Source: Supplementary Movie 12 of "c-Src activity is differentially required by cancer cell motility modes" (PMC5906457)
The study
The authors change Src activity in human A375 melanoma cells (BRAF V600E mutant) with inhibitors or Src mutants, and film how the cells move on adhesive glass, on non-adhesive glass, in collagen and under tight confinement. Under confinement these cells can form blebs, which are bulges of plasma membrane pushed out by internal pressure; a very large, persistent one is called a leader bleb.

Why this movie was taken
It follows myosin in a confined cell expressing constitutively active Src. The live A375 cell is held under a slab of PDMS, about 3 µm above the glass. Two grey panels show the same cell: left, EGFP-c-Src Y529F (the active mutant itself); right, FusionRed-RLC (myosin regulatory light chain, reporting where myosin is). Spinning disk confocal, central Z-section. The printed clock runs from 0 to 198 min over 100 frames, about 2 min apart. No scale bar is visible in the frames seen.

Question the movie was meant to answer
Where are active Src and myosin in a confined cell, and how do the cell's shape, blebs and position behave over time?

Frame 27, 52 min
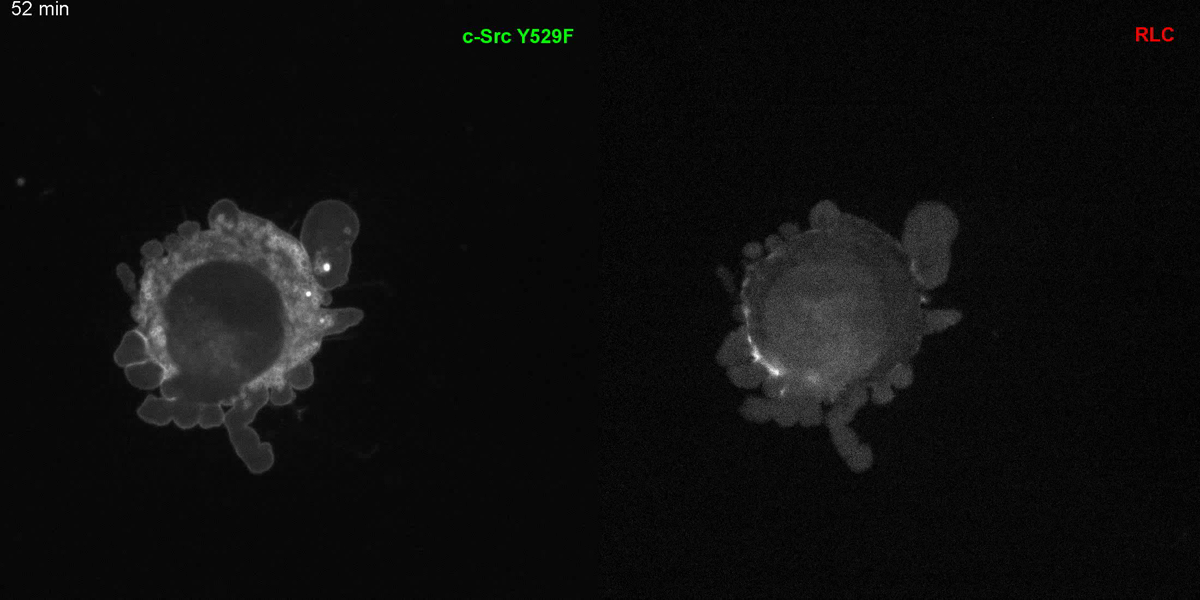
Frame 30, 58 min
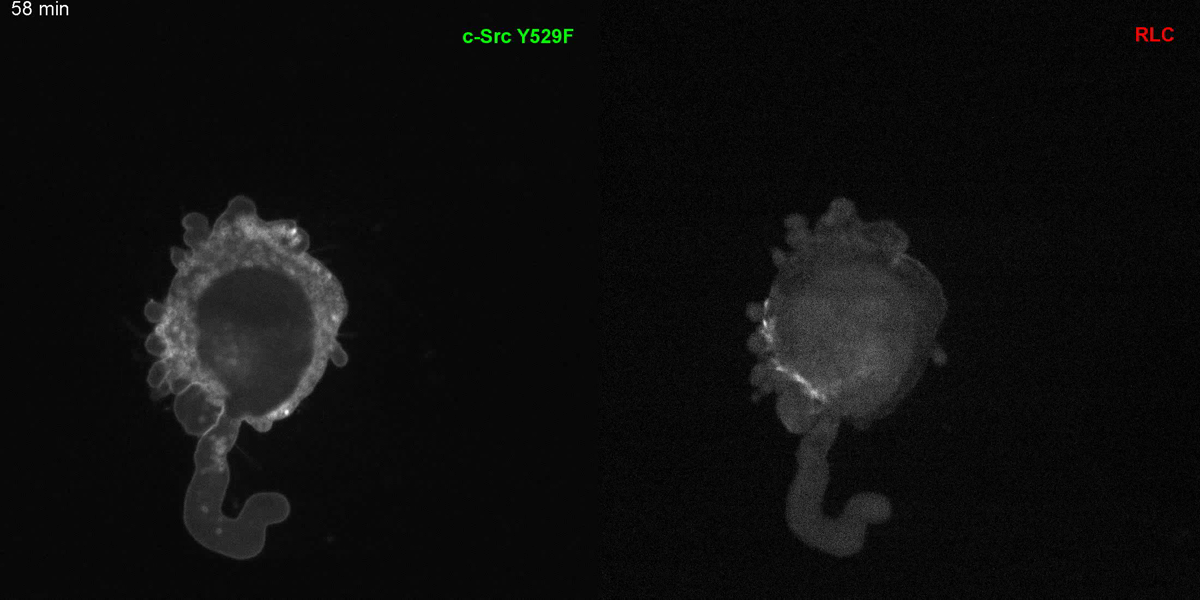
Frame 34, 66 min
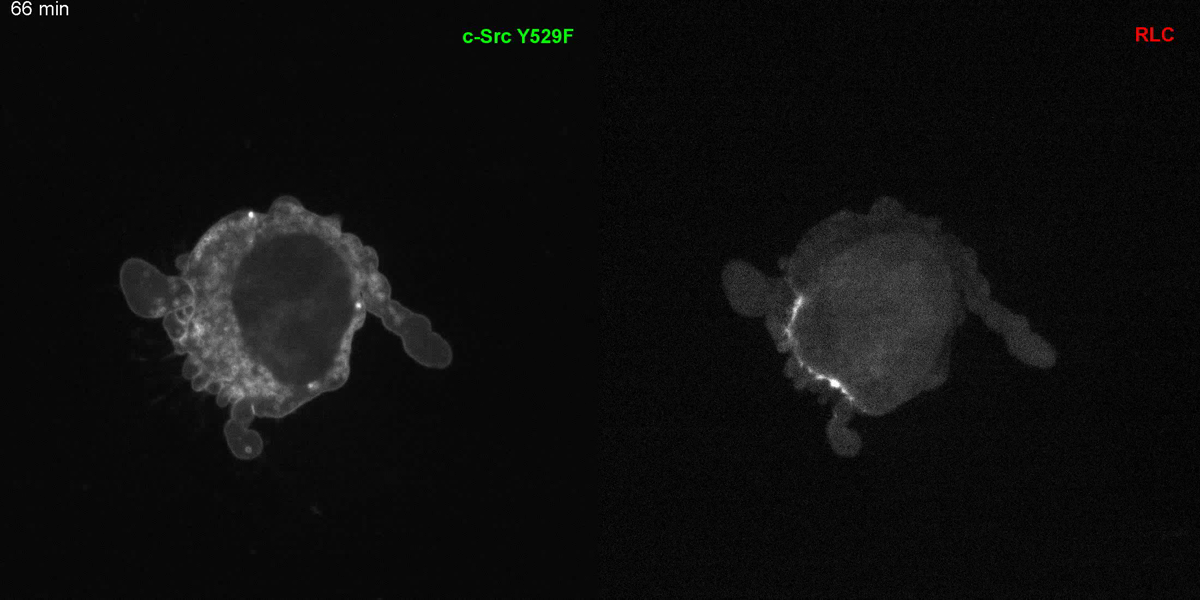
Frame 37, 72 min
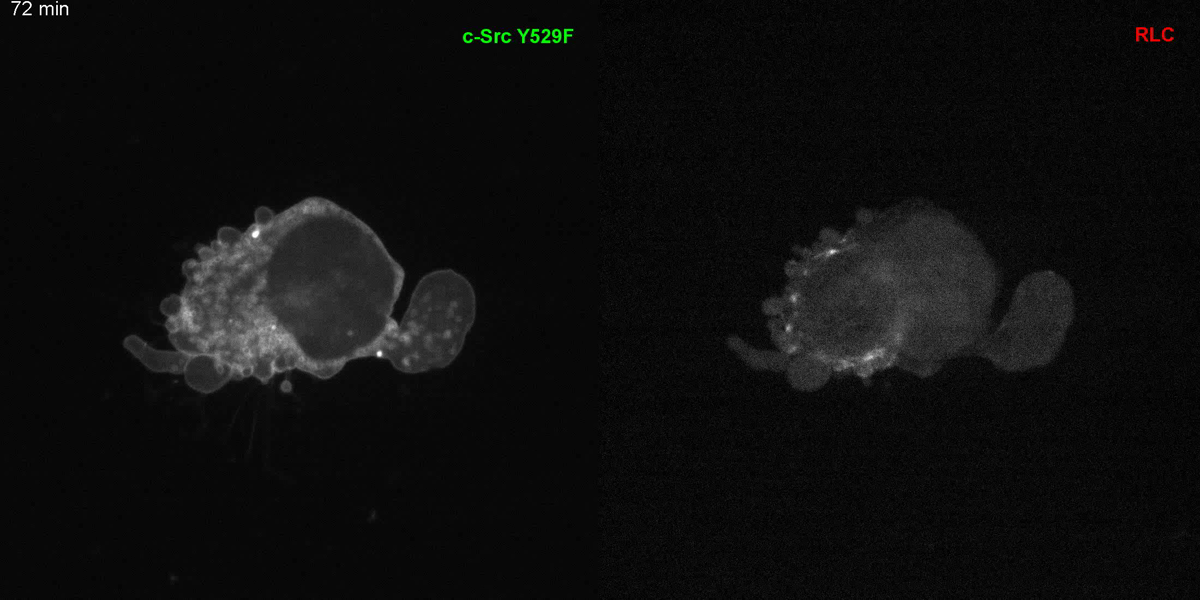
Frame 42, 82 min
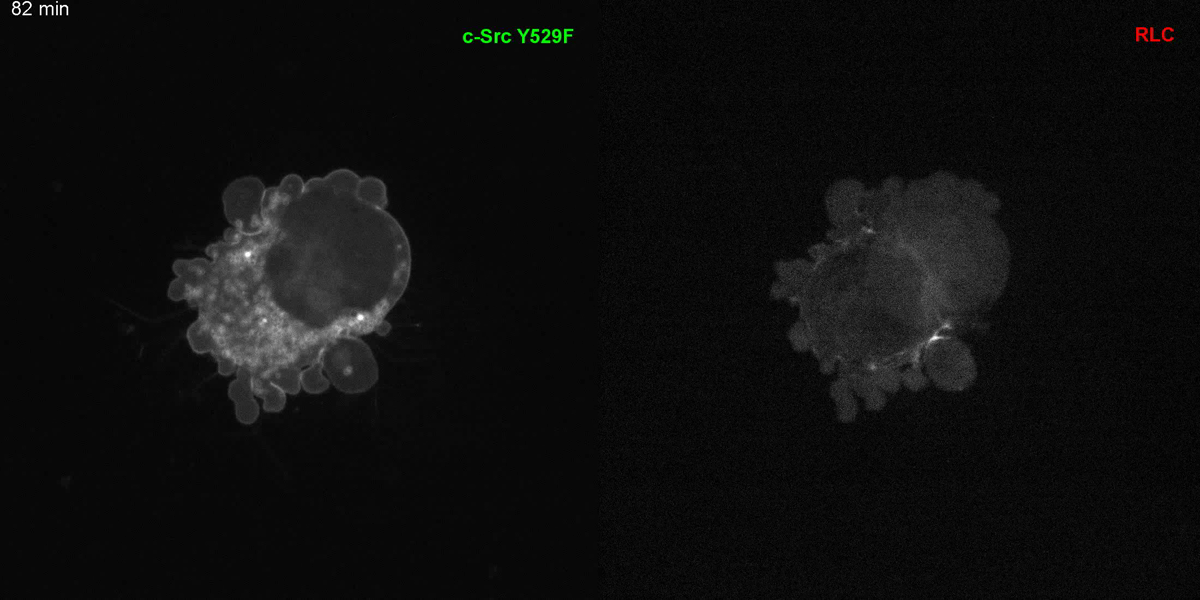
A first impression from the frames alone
Bright granules spread in opposite directions around the nucleus while granular cytoplasm collects beside the RLC arc. Seen: at 52 min the bright Src-positive granules lie together on one side of the nucleus. Through 56, 58, 62, 66 and 72 min the brightest appears progressively over the top of the nucleus toward the far side, while another appears progressively along the opposite side toward the bottom. By 82 min they lie roughly on opposite sides of the nucleus. Over the same time granular cytoplasm accumulates beside the RLC arc. Inference: this cannot be rigid body rotation. It fits two-sided cytoplasmic or cortical flow converging on the contractile edge, or the nucleus being pushed away from that edge so cytoplasm must pass around both sides. The notes describe rotation mainly before 50 min and do not explain this divergence. Granule identity is inferred from brightness and continuity.

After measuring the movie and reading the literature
Nucleus leaves myosin edge, splitting granules around it
In one episode in one squeezed melanoma cell with overactive Src, the nucleus moved about two-thirds of its own diameter away from a myosin-rich edge while the granular cytoplasm stayed almost still, and two bright granules that had been neighbours ended on opposite sides of the nucleus.

What could not be tested comes first: no movie here perturbs myosin, labels the nucleus, or gives a control cell with the same two probes. The evidence is one cell and one tracked episode.

The first reader noticed bright Src-positive granules spreading both ways around the nucleus at 52-82 min. That is real. Two bright granules 28 px apart at 54 min are 180 px apart at 70 min, one having gone counterclockwise over the top of the nucleus and the other clockwise down its right side. A third, dimmer track goes under the nucleus into the granular mass, with weaker links. Rigid motion leaves 56-83 px of error, against 19-23 px in an earlier turn of the same cell. Two links of the second granule are ambiguous; swapping the two brightest still gives divergence.

The reader offered converging flow, or a nucleus leaving the myosin edge. Between 54 and 70 min the nucleus moves 86 px away from the RLC arc and the outline 41 px, while the granular cytoplasm's centroid moves 2 px along that axis; the two bright granules are displaced sideways by 72 and 79 px. Cytoplasm 'collecting' by the arc is largely cytoplasm left behind: its share on that side goes from 0.27 to 0.98 at steady area. Seen relative to the outline, though, all three granules go toward the arc, so flow is not excluded. Bleb suction may add to one path.

Beyond the episode the evidence is mixed. Nuclear velocity in the lab frame opposes the RLC direction (-0.71; -0.63 held out; controls to about -0.36). But the body does too (-0.54), and relative to the body the held-out value, -0.32, is no better than controls. RLC does not lead: the best correlation has RLC 4 min after velocity. After 3 large RLC shifts the nucleus became clearly opposite once, slowly once, and inconsistently once. So 'pushed by myosin' is untested, and a recurring shuttle is not established. The other 4 movies opened gave no adequate test.

The paper reports uneven RLC in these cells and non-persistent migration, and Fig 5c' appears to show this cell, but the parting and nuclear passage are not described in the text or in Figs 5 and 6. The nearest paper opened already ties confined movement to RLC at the trailing edge; contractile rears and cytoplasmic flow to actomyosin poles are also known. What is left as new is a single well-tracked parting of granules around a moving nucleus.

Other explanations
1. Two-sided cortical or cytoplasmic flow converging on the arc (about 18%). For: G3 and the granular mass end beside the arc; relative to the body outline all 3 granules go 36-70 px toward it. Against: in the lab frame the cytoplasm centroid is almost still and 2 of 3 granules keep their distance to the arc through f36. Which frame matters depends on anchoring to the glass, which is untested.

2. Whole-cell movement with contents left behind (part of the best explanation, not excluded as the larger part). The outline moves 41 of the nucleus's 86 px, and the held-out body-frame relation does not beat its null.

3. Rigid rotation (under 3%): opposite-sign angles, 56-83 px residual.

4. Mistaken identity (about 5% for the G1-G2 divergence). G1/G2 can be swapped at f27-28 and both assignments diverge. G2 is also ambiguous at f29-30, but both candidates lie on the right side. G3 is insecure and is not needed.

5. Bleb suction (contributory; about 20% as the main cause of G2's path): bright granules lie in an upper-right bleb at f26-28 and G2 lies at or in right-hand blebs at f35-39. It does not explain the bulk transfer.

6. Focus or Z shift (about 5%): the transfer is gradual at stable area, but a route over or under the nucleus cannot be excluded in one plane.

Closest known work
Nearest opened: PMC11068741 (passages), confined THP-1 monocytes whose movement correlates with high RLC at the trailing edge. Same: movement away from an RLC-rich edge. Left as new here: one episode of two granules parting around the nucleus with granular cytoplasm nearly still.

PMC4328143 (passages opened): zebrafish progenitors; contractility fluctuations trigger polarized motility with rear myosin and rearward cortical flow. Same: myosin-rich rear. Differs: stable polarity, measured cortical flow. Its positive feedback also supports the reading that rear RLC can be a consequence of flow.

PMC10866705 (passages opened): ascidian oocytes; cytoplasm near the cortex flows toward the actomyosin-rich pole. Same: reorganization of cytoplasm relative to that pole. Differs: egg, measured flow, no displaced nucleus in those passages.

PMC4522647 (passages opened): confined A375 cells; leader blebs exclude nucleus and organelles. Same cells, different event.

PMC2705188 (opened): only reference entries came back, among them Paluch 2005 on shape oscillations after cortex breakage; that paper was not read and remains a lead that could make this ordinary.

PMC7295813 (abstract only): actomyosin positions nucleus-like clusters in droplets.

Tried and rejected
- First nuclear segmentation merged nucleus and bleb at f76-79; a replacement run gave no output; the continuity-guided version still has 67, 31 and 29 px steps at f78, f82 and f83. Only f76-80 were dropped in the held-out test, so f82-83 remain.
- Nuclear offset against RLC at zero lag: within its null.
- Nuclear velocity relative to body, held out: -0.32, not beyond its controls.
- RLC leading nuclear motion: not supported; best at -4 min.
- Automatic granular angles for S9, S10, S13: noisy, not used.
- S11 body velocity against RLC: -0.21, beyond its null minimum of -0.15, but tracking jumped; if real it would argue against anything special to Src Y529F. First attempt failed (7 valid frames).
- Circular-shift and reversed nulls use one autocorrelated series and are not independent samples.
- Nuclear rotation was not measured.

